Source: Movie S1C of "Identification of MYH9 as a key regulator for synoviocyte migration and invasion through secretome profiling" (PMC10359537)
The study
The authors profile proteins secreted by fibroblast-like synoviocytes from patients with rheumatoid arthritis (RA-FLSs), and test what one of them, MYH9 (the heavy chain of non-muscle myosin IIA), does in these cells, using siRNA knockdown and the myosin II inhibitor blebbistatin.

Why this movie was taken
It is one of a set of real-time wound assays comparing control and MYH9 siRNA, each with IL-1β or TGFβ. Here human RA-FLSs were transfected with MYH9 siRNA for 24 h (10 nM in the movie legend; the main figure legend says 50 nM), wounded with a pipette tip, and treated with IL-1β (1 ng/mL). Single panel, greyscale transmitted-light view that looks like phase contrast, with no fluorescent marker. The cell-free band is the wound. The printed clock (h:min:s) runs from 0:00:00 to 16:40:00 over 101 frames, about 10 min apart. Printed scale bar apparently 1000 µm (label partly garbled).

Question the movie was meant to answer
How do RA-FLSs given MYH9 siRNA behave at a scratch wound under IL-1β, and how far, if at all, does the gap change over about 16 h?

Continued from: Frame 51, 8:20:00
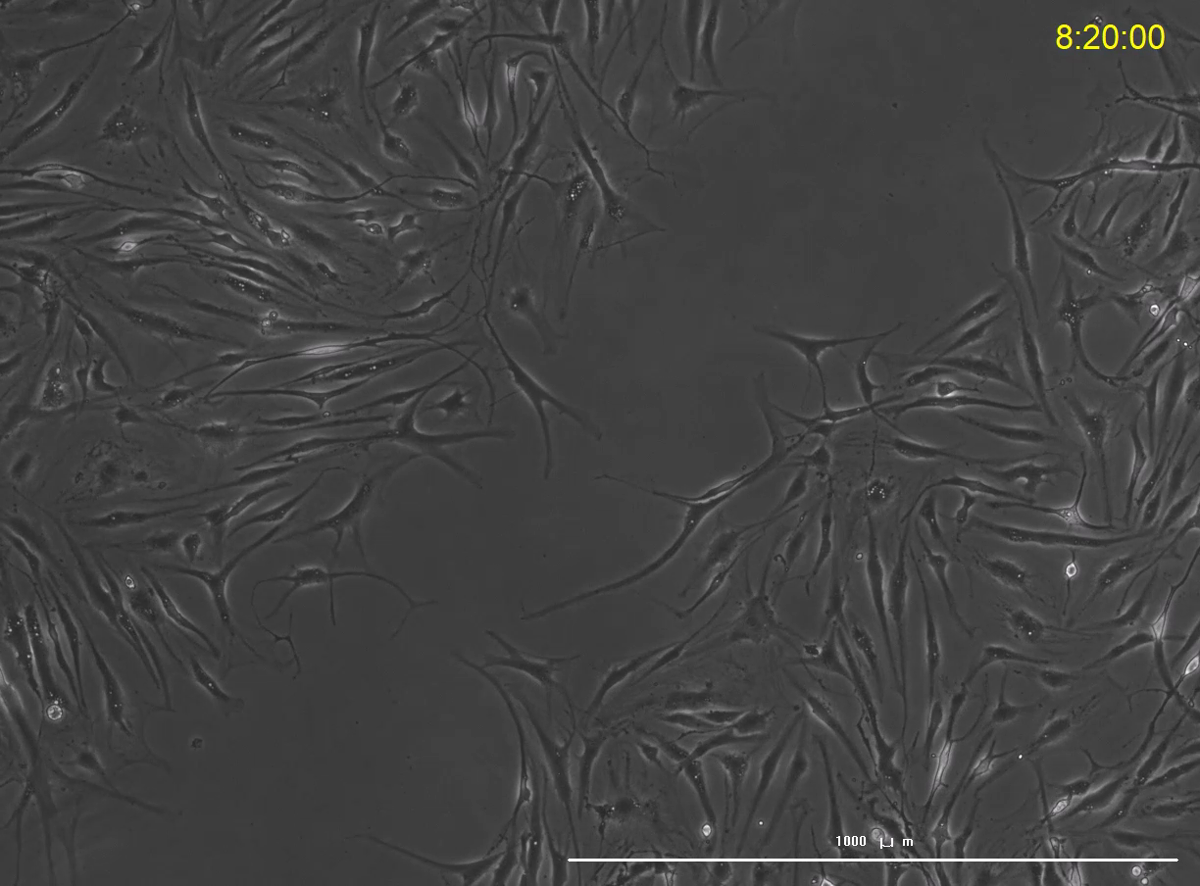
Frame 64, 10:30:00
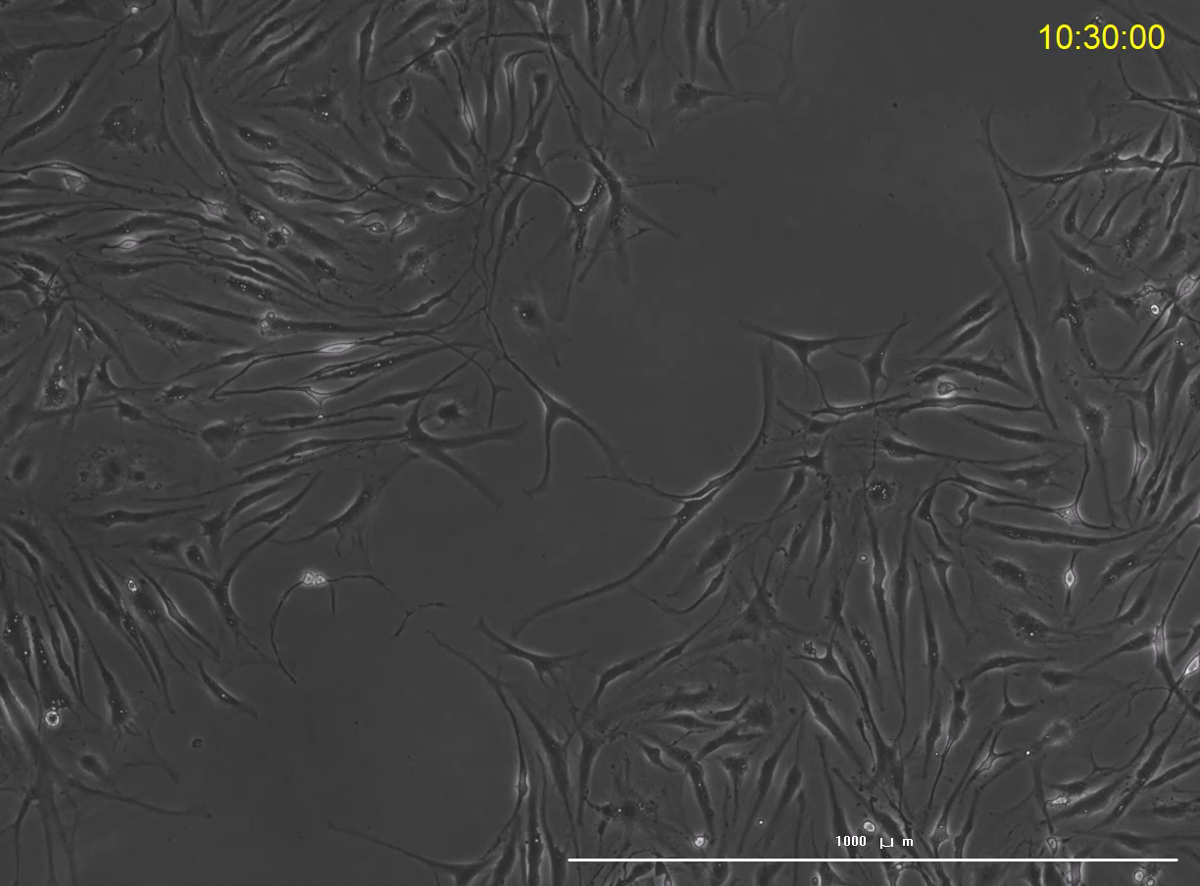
The fibroblasts are starting to bridge the wound locally, as individual cells, and one of them is dividing. The advancing cell beside the bundle carries its body another 60 µm or so, just under 30 µm per hour and within the usual fibroblast range. Residual IIA, IIB or front adhesions must therefore supply enough traction, although its long tail still trails. By about 10:10 one arm appears to meet the fine process of the multi-armed cell opposite; overlap without adhesion remains possible. Other edge cells mainly extend processes by tens of micrometres, and the T-shaped cell's body barely moves, so wide stretches remain open.

The long-process cell keeps its body in place until about 9:50, becomes compact and phase-bright by 10:10, and by 10:30 shows two rounded bodies lying side by side along the line of its arms. That is mitosis, not contraction or death. Its arms stay as thin filaments, so the cell rounds without letting go of the substrate. Rounding and cleavage both normally need cortical myosin II, so IIB or residual IIA must suffice here. Behind the edge, most cells keep their arrangement.

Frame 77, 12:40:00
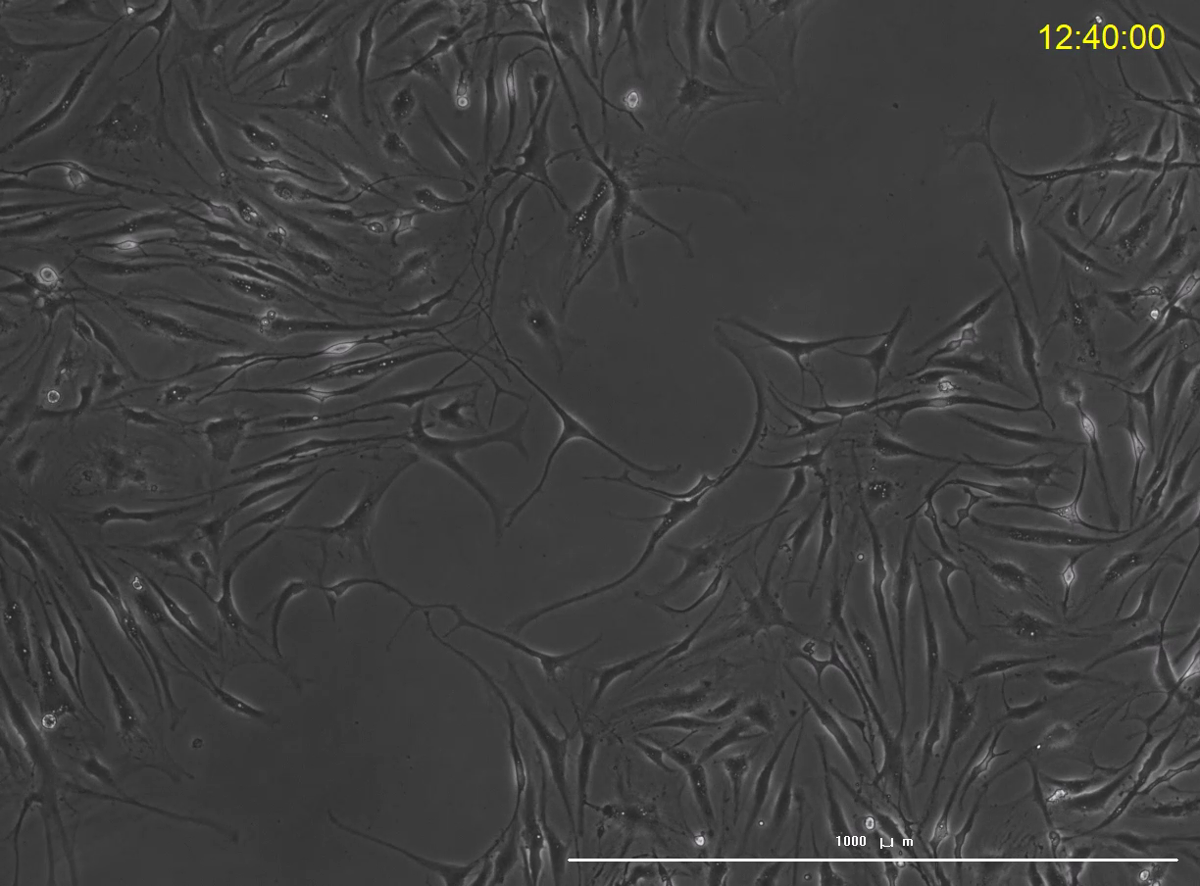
The fibroblasts are dividing in a cluster as well as bridging the wound. The long-process cell's two daughters stay joined by a narrow link at first, flatten by about 11:40 and re-spread along the retained arms, as expected when fibres left from interphase guide daughters back into the mother's footprint (PMC7614879). One daughter's process then appears to meet a tip from the opposite margin, making a second local bridge.

On the opposite side, one cell behind the edge rounds at about 10:40 and shows two bodies by 11:20, a second rounds by 11:00 and has pinched in two by 11:40, and a third nearer the margin follows by 12:20. In the bundle-side sheet another splits by 12:30, and two more are still round at 12:40. Furrow ingression normally depends on myosin II, so these cells keep enough function for it, probably from IIB or residual IIA; final abscission cannot be resolved.

The advancing cell beside the bundle moves only about 40–45 µm, its tail still trailing, while its arm overlaps more of the opposite cell's process. Broad stretches stay open. Because division contributes cells and processes at the edge, gap narrowing is not a pure readout of migration.

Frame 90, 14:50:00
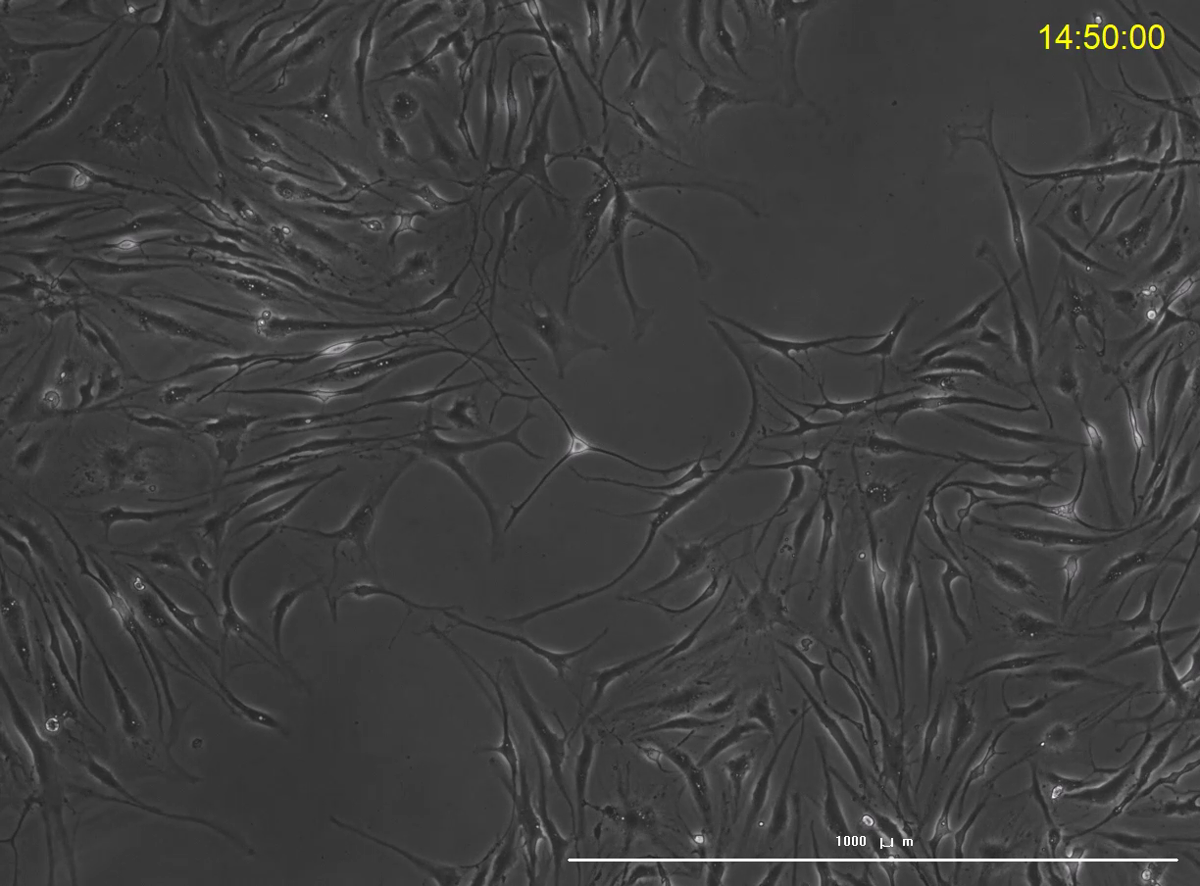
The leading fibroblast is changing from a traveller into a taut knot. It moves roughly 30–40 µm in just over two hours, more slowly than before, then narrows from about 13:40 into a compact, phase-bright body held by three thin, straight arms. Early mitotic rounding is plausible given the earlier divisions, but contraction between anchored arms would look similar. Either would normally need cortical myosin, so some force remains even though the tail stays attached.

Along the bundle-side margin, a rounded cell elongates and separates into two bodies that spread again by about 13:40, so it probably divided. At the lower bridge, the earlier daughters lose their visible connection, which favours completed separation, while one stays linked toward the opposite tip.

Elsewhere, the large multi-armed cell on the bundle-side margin lengthens its arms by up to about 60 µm with little body movement. The wound is now partitioned by bridges, but its large cell-free areas persist.

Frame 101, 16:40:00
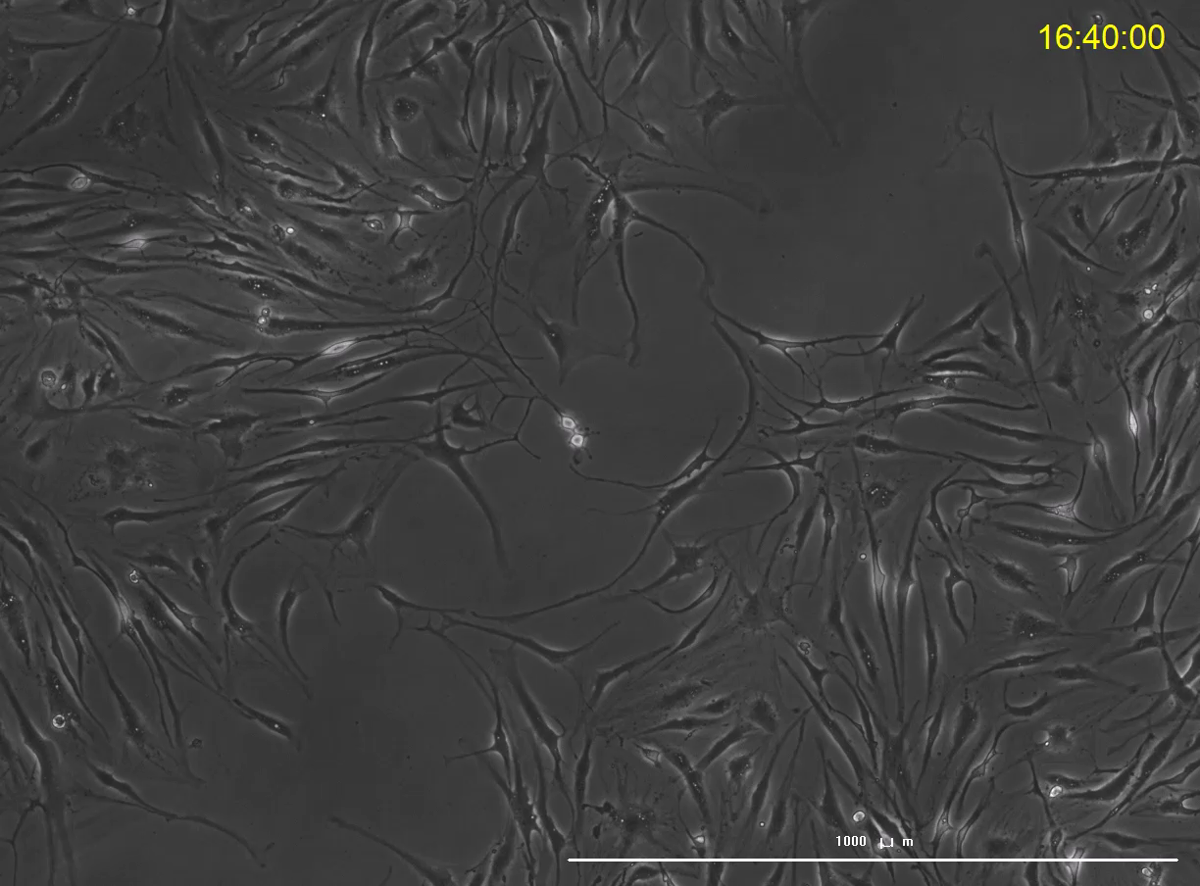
The leading fibroblast was entering mitosis, which settles the earlier choice between mitosis and contraction. Its two front arms, each well over 100 µm long, collapse largely within 20 minutes, and the body recoils about 25 µm toward its tail, which shows that the arms had been pulling against it. The body is round by 15:30, and two bodies appear by 16:00 and begin putting out short projections by 16:40. Rounding combines adhesion loss with cortical tension, and the cleavage implies that enough myosin II activity remains, from IIB or residual IIA. The tail still holds even as the front lets go, and that loss breaks the first bridge, so division here temporarily undoes wound coverage.

Elsewhere the large multi-armed cell extends one arm by roughly 45 µm and another by about 25 µm while its body stays put. The second appears to meet an arm from the opposite margin at about 16:00, probably making a new bridge. At the lower bridge, one daughter shifts about 40 µm inward and stays linked.

After 16 h 40 min roughly half of the original cell-free area remains, partitioned by arms but not closed. Long arms outpacing bodies and persistent tails fit weakened IIA traction, but long branched arms also form in the matching control-siRNA movie, so shape alone cannot be attributed to MYH9 knockdown.

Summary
Synovial fibroblasts crawl mostly as individuals: actin assembly extends the front, adhesions hold it, and myosin II pulls the body along and helps free the tail. The wound began about half a millimetre wide. Tips began advancing within the first 20 minutes, but until roughly 3 h the edge cells mainly probed the gap with thin processes while their bodies stayed back. Body movement became clear in a few cells by 6:10, led by the cell beside the aligned bundle, which moved at up to about 35 µm per hour but never released its tail. Arms from opposite margins first appeared to meet by about 10:10, and more bridges formed later. From 10:30 the cells also divided: the long-process cell rounded at 10:10 and showed two bodies by 10:30, at least six more cells in the sheets and at the margins split by 12:50, and the leading cell rounded by 15:30 and showed two bodies by 16:00, losing its bridging arms. Most cells behind the edge kept their arrangement. At 16:40 the wound was partitioned by long processes but still open.

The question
The movie answers this partly. Under the stated MYH9 siRNA plus IL-1β condition, the fibroblasts stay attached, protrude, travel singly and divide. The cell-free area falls by about half, from roughly 0.9 to 0.4–0.45 mm², unevenly and without closing: 0:00:00 against 16:40:00 shows this best, with 2:10:00 marking probing at almost unchanged width, 6:10:00 body movement and 10:30:00 bridging. Arms account for part of the narrowing and division alters coverage, so gap width is not a pure measure of migration. In the matching control-siRNA movie with IL-1β, a gap of similar starting area shrinks by roughly 75–85% in the same time and is already narrower by 2:10. That fits slower closure after MYH9 knockdown, but it is one field per condition, and both identities rest on file order. Proof needs replicate wounds and knockdown confirmation; what IL-1β itself adds needs an unstimulated wound.

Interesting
Dividing edge cells handle their arms differently. The long-process cell kept filaments along which its daughters re-spread; the leader lost its front arms, recoiled, and kept its tail. The divisions are fairly certain, a rule is not. Retraction fibres that persist through mitosis guide daughters in other cells (PMC7614879), and very elongated endothelial and mesenchymal-like cells can divide with little rounding (PMC7619237). Imaging tagged integrin or paxillin with a DNA marker would test whether arm adhesions decide the outcome here.

Bodies lag behind long, branching arms, and tails persist. I am confident of the shape, but not of its cause. Loss of myosin IIA gives branched cells with long trailing extensions elsewhere (PMC8391736), yet long branched arms also appear in the control-siRNA movie, so the shape may be ordinary for these synoviocytes. Tracking fronts, bodies and tails in control, knockdown and siRNA-resistant MYH9 rescue cells, with traction force microscopy, would separate these.

Opposing arms that seem to meet often stay overlapped rather than promptly retracting, as contact inhibition would predict. Adhesion, perhaps through cadherin-11, which forms synoviocyte contacts elsewhere (PMC8206096), is a guess; simple overlap is possible. Higher-resolution imaging of cadherin-11 and actin, plus cadherin-11 blockade, would test it.

